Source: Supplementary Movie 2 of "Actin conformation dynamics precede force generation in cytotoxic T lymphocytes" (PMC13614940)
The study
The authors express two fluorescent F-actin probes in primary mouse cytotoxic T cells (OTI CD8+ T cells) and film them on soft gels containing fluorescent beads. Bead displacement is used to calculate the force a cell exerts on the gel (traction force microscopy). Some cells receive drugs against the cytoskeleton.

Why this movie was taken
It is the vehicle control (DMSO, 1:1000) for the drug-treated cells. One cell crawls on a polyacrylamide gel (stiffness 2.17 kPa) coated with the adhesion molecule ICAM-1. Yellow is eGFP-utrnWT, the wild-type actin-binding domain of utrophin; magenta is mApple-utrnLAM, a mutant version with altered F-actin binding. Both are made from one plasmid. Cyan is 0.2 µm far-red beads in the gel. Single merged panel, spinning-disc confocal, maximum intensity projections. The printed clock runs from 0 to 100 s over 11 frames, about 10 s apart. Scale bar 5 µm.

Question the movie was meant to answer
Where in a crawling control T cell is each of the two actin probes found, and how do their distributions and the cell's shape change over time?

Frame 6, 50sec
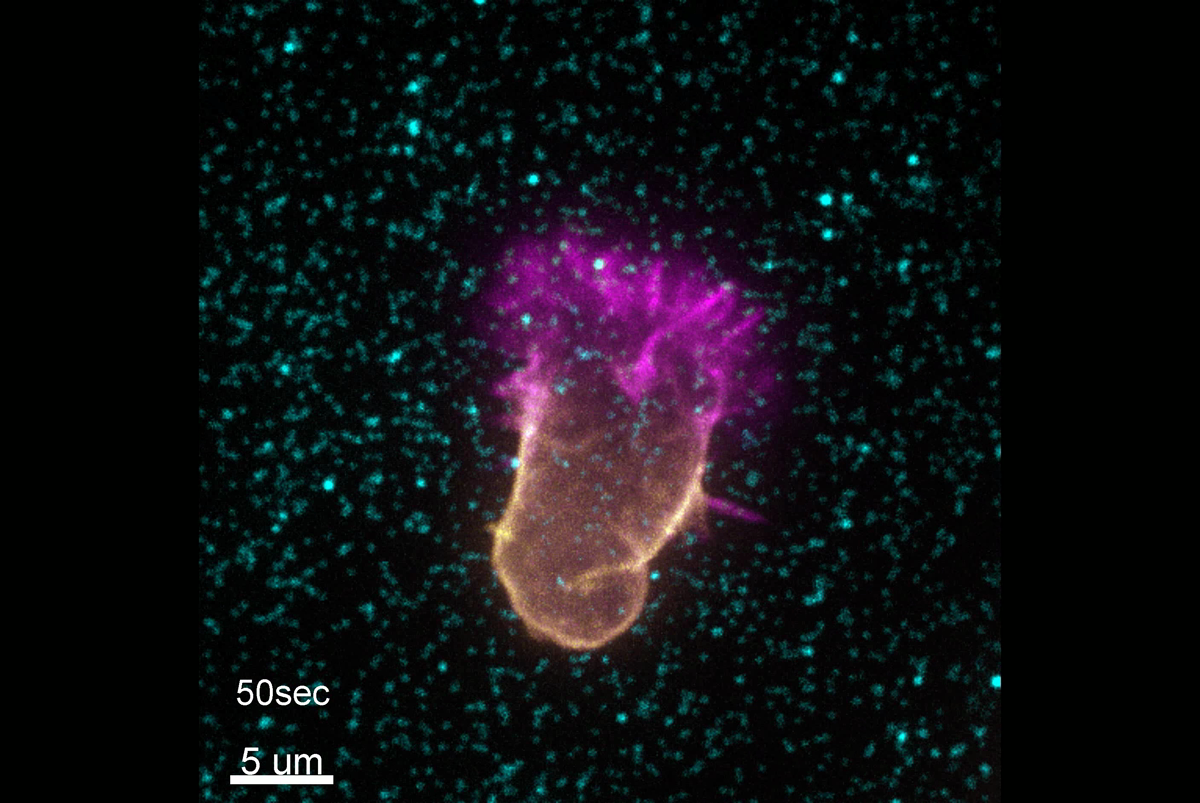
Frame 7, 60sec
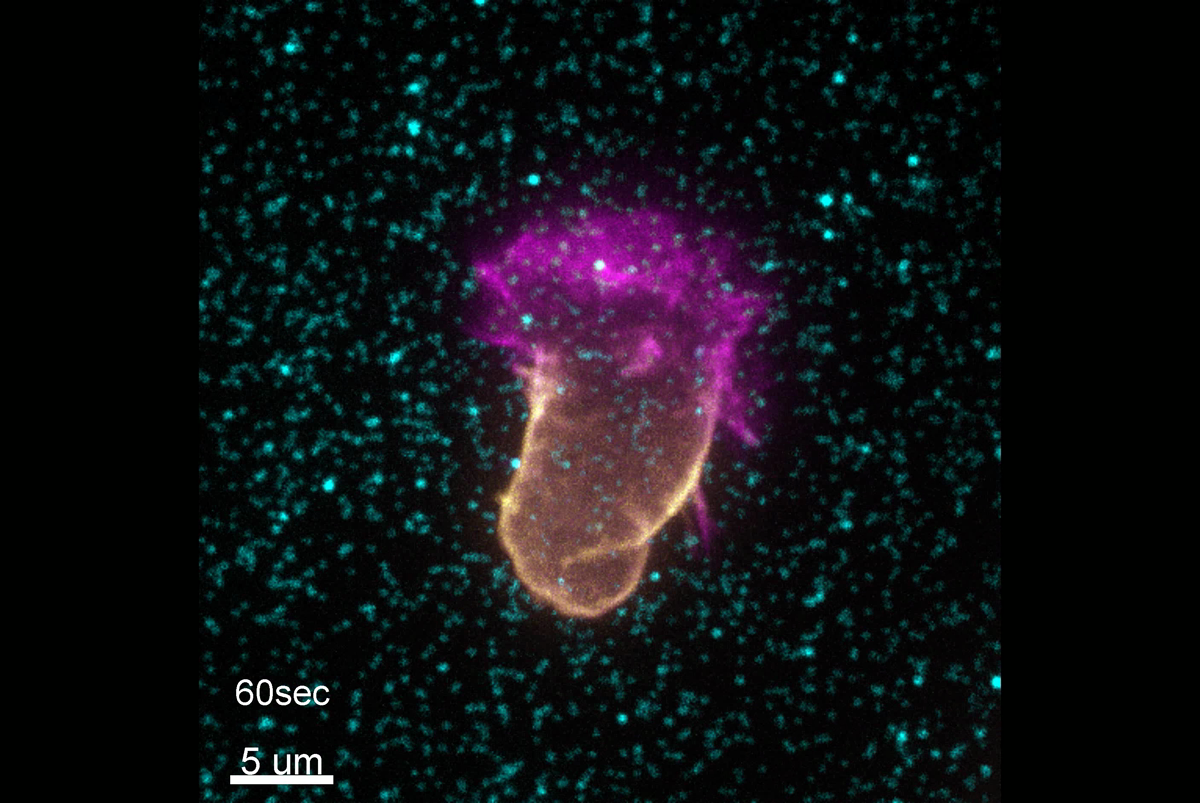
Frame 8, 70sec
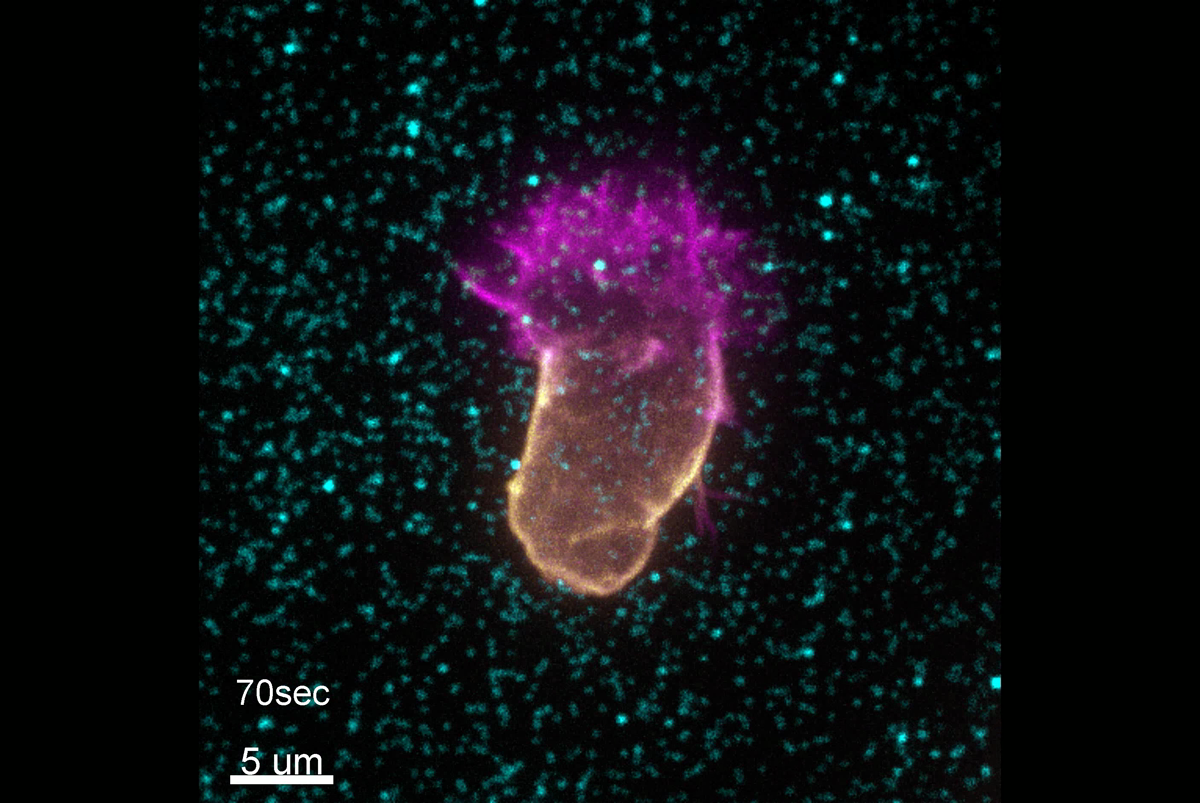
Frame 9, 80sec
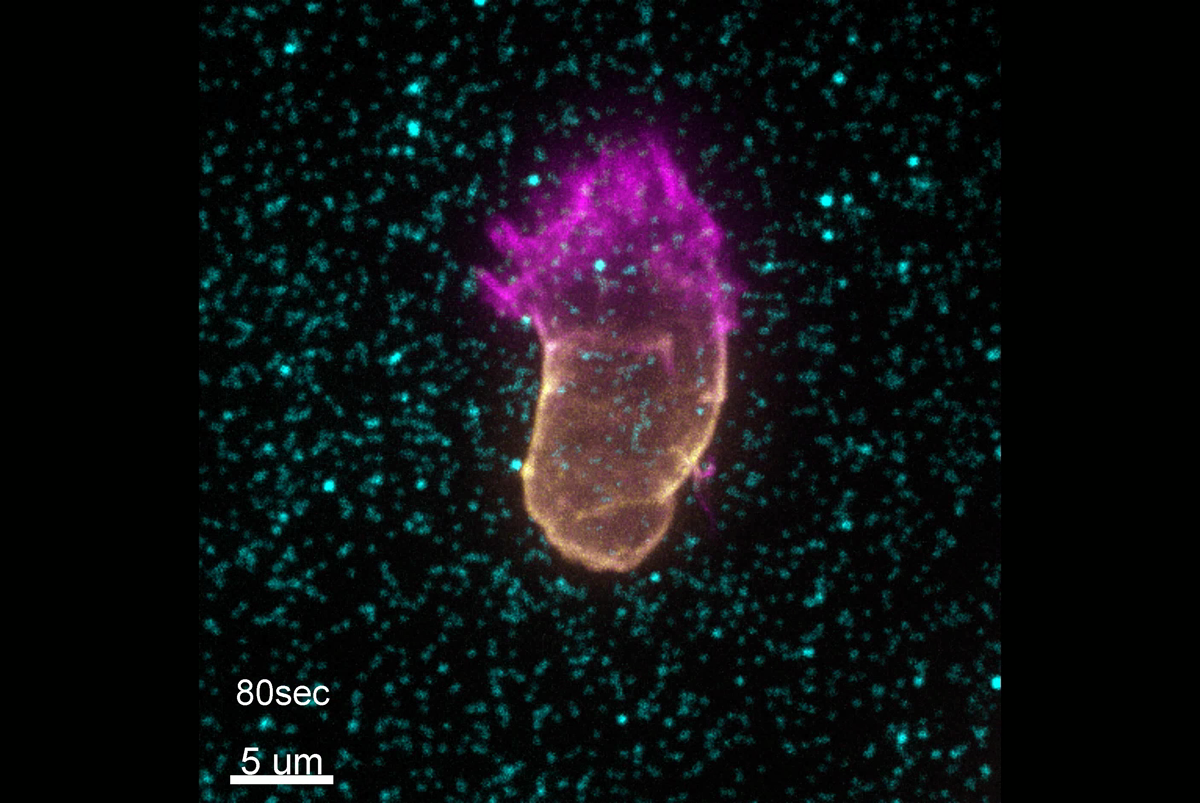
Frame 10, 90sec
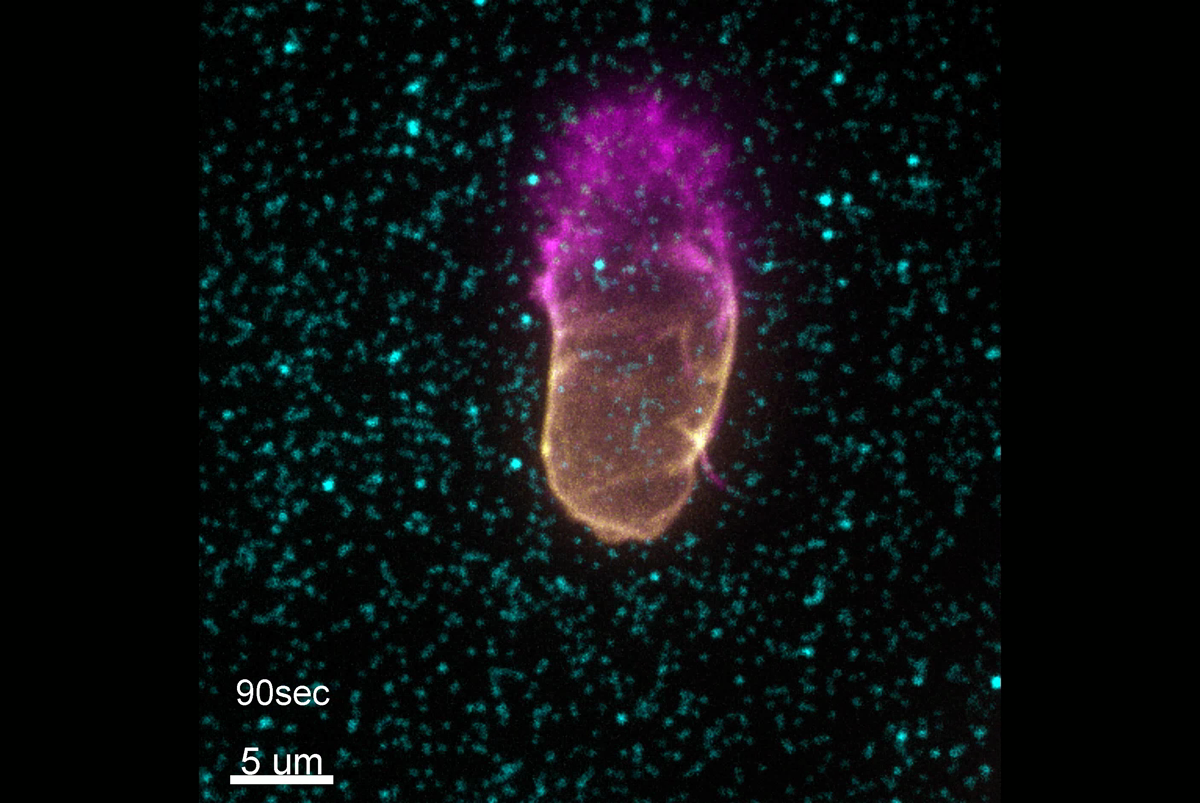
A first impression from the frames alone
A thin tail stays utrnLAM-rich beside utrnWT-rich cortex while the opposite retracted nub converts, so axial position alone does not set probe preference. Seen: the flank spike at 50 s, the strands at 60-70 s, the curl at 80 s and the tail at 90-100 s all stay utrnLAM-rich, although their root cortex is utrnWT-rich. The opposite nub, at a similar distance along the cell, has already switched. Inference: conversion may depend on retraction into cortex, or on filament packing, tension or membrane curvature in thin extensions, more than on front-rear position. Continuity between tail stages is probable, not proven, and new growth could refresh young actin.

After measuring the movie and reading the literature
Side spikes look front-like beside rear-like cortex
In one crawling T cell, thin spikes on its right side carried mostly the front-type actin probe beside cortex rich in the other probe, and one left spike switched within 20 seconds as it shrank, but spikes in two other cells became or were rear-type while still extended, so shrinking is not required.

Two limits come first. Retraction as the required trigger was tested and came out against the claim. Age, packing, tension and curvature could not be separated, because sampling is 10-15 s and neither membrane nor filament age is marked.

In a crawling T cell, front actin prefers the mutant probe (utrnLAM), while the rear cortex carries more wild-type probe (utrnWT). The reader saw a thin flank tail that stayed front-like and an opposite nub that had turned rear-like. Both are real. On a yellow fraction where the front reads 0.10-0.11 and rear cortex 0.55-0.58, right-flank strands are utrnLAM-dominant in 6 of 6 frames, tip below root in 5 of 6; 70 s is the exception. The final tail roots at 0.19-0.20 of cell length from the rear, where the body averages about 0.55. Axial position alone cannot explain that difference in this cell.

The left nub is one event. At 0 s it is a spike reading about 0.1, like the right spike at 50 s; by 20 s it is a stub at 0.66 and stays near 0.7. Neighbouring-edge subtraction leaves 0.59-0.77 in 4 of 4 frames, so cortex blur is not the cause.

Movie 1, on glass, agrees in part. Among 10 scored protrusion-frames from a few spikes, the tip half is utrnLAM-dominant in 8 and lower than the root half in 10, once trivially. One trailing fibre keeps its utrnLAM-rich tip for 60 s and collapses into a utrnWT-rich knot. Two side spikes, however, are mostly utrnWT-rich while still extended. In the CK666 cell, 0 of 6 rear-spike frames are utrnLAM-dominant although front spikes are. That cell is drugged and its rear bulb very bright, but it leaves room for a positional contribution and shows that being a thin spike is not enough. Myosin- and formin-inhibited movies have no rear tails to test.

The economical reading is a root-to-tip gradient in filopodia or retraction fibres, with utrnWT-rich actin appearing from the root, with or without collapse. Strand direction, number and length change between frames, so fresh tip growth may renew young actin. Cause is untested.

The source paper states utrnLAM enrichment at filopodial tips, and Supplementary Fig. 3a shows what appears to be this tail, strong in utrnLAM and faint in utrnWT. Main figure images could not be opened. What remains new is a description of side and rear spikes and one timed switch, partly echoed in one other cell: a new case of a known kind.

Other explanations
1. Fresh growth at every frame: about 45% for at least part of the right-flank series, compatible with the best explanation. For: direction and number of strands change, and the tail lengthens from 2.1 to 2.6 µm and swings outward at 90-100 s. Against: Movie 1 trailing fibre stays recognisable for 60 s, though tip polymerisation is not excluded.

2. Age alone: about 40% as the main cause; raised because extended spikes can be WT-rich without retracting. A probe-residence version is weakened by similar in vitro dwell times, 1.1 and 1.3 s.

3. Retraction into cortex as the required switch: about 10%. For: 1 nub and 1 fibre collapse. Against: WT-rich extended spikes in Movie 1 and under CK666.

4. Thinness or curvature alone: under 10%; CK666 rear spikes and Movie 1 side spikes are thin and WT-rich.

5. Optical mixing with cortex explaining the nub: about 5%; blur control excess 0.59-0.77.

6. Display, bleaching or channel lag: under 10%. References are flat; Supplementary Fig. 3a shows the tail in separate channels. Low sensitivity in dim tips may exaggerate the bias.

7. Axial position as the sole determinant: about 5%; contradicted by spike and cortex differing at one position in this cell. A positional contribution is likely.

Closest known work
Nearest: PMC13614940 (source; opened). Same: utrnLAM enriched at filopodial tips; this tail is even shown in Supplementary Fig. 3a. Left as new: description of side/rear spikes with utrnLAM-rich distal parts next to utrnWT-rich cortex, and one timed spike-to-stub switch.

PMC7688639 (Harris et al. 2020; opened as keyword passages). Same: utrnLAM is shifted to the front relative to utrnWT and binding depends on filament conformation. Differs: neutrophil-like cells, front and back 1 µm regions; no passage found on retraction fibres or timed switching of a spike.

Yamashiro 2019 (convection-induced probe bias): seen only as a reference; not found by search, so a lead. Other search hits were seen as titles and abstracts only.

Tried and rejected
Rejected: retraction as a necessary switch, and thinness as sufficient. Fixed-line sampling missed curved strands. A ridge chosen on M alone could bias toward magenta; repeated on Y+M with the same conclusion for the right flank. First CK666 crops were misplaced and show only beads; corrected. Movie 1 frame 11 rear path missed the strand (signal 2-4 units) and was excluded from counts. CK666 frame 9-10 spike values have little M signal and frame 10 root 0.48 is near-neutral. fY thresholds are display units and not equivalent across movies.

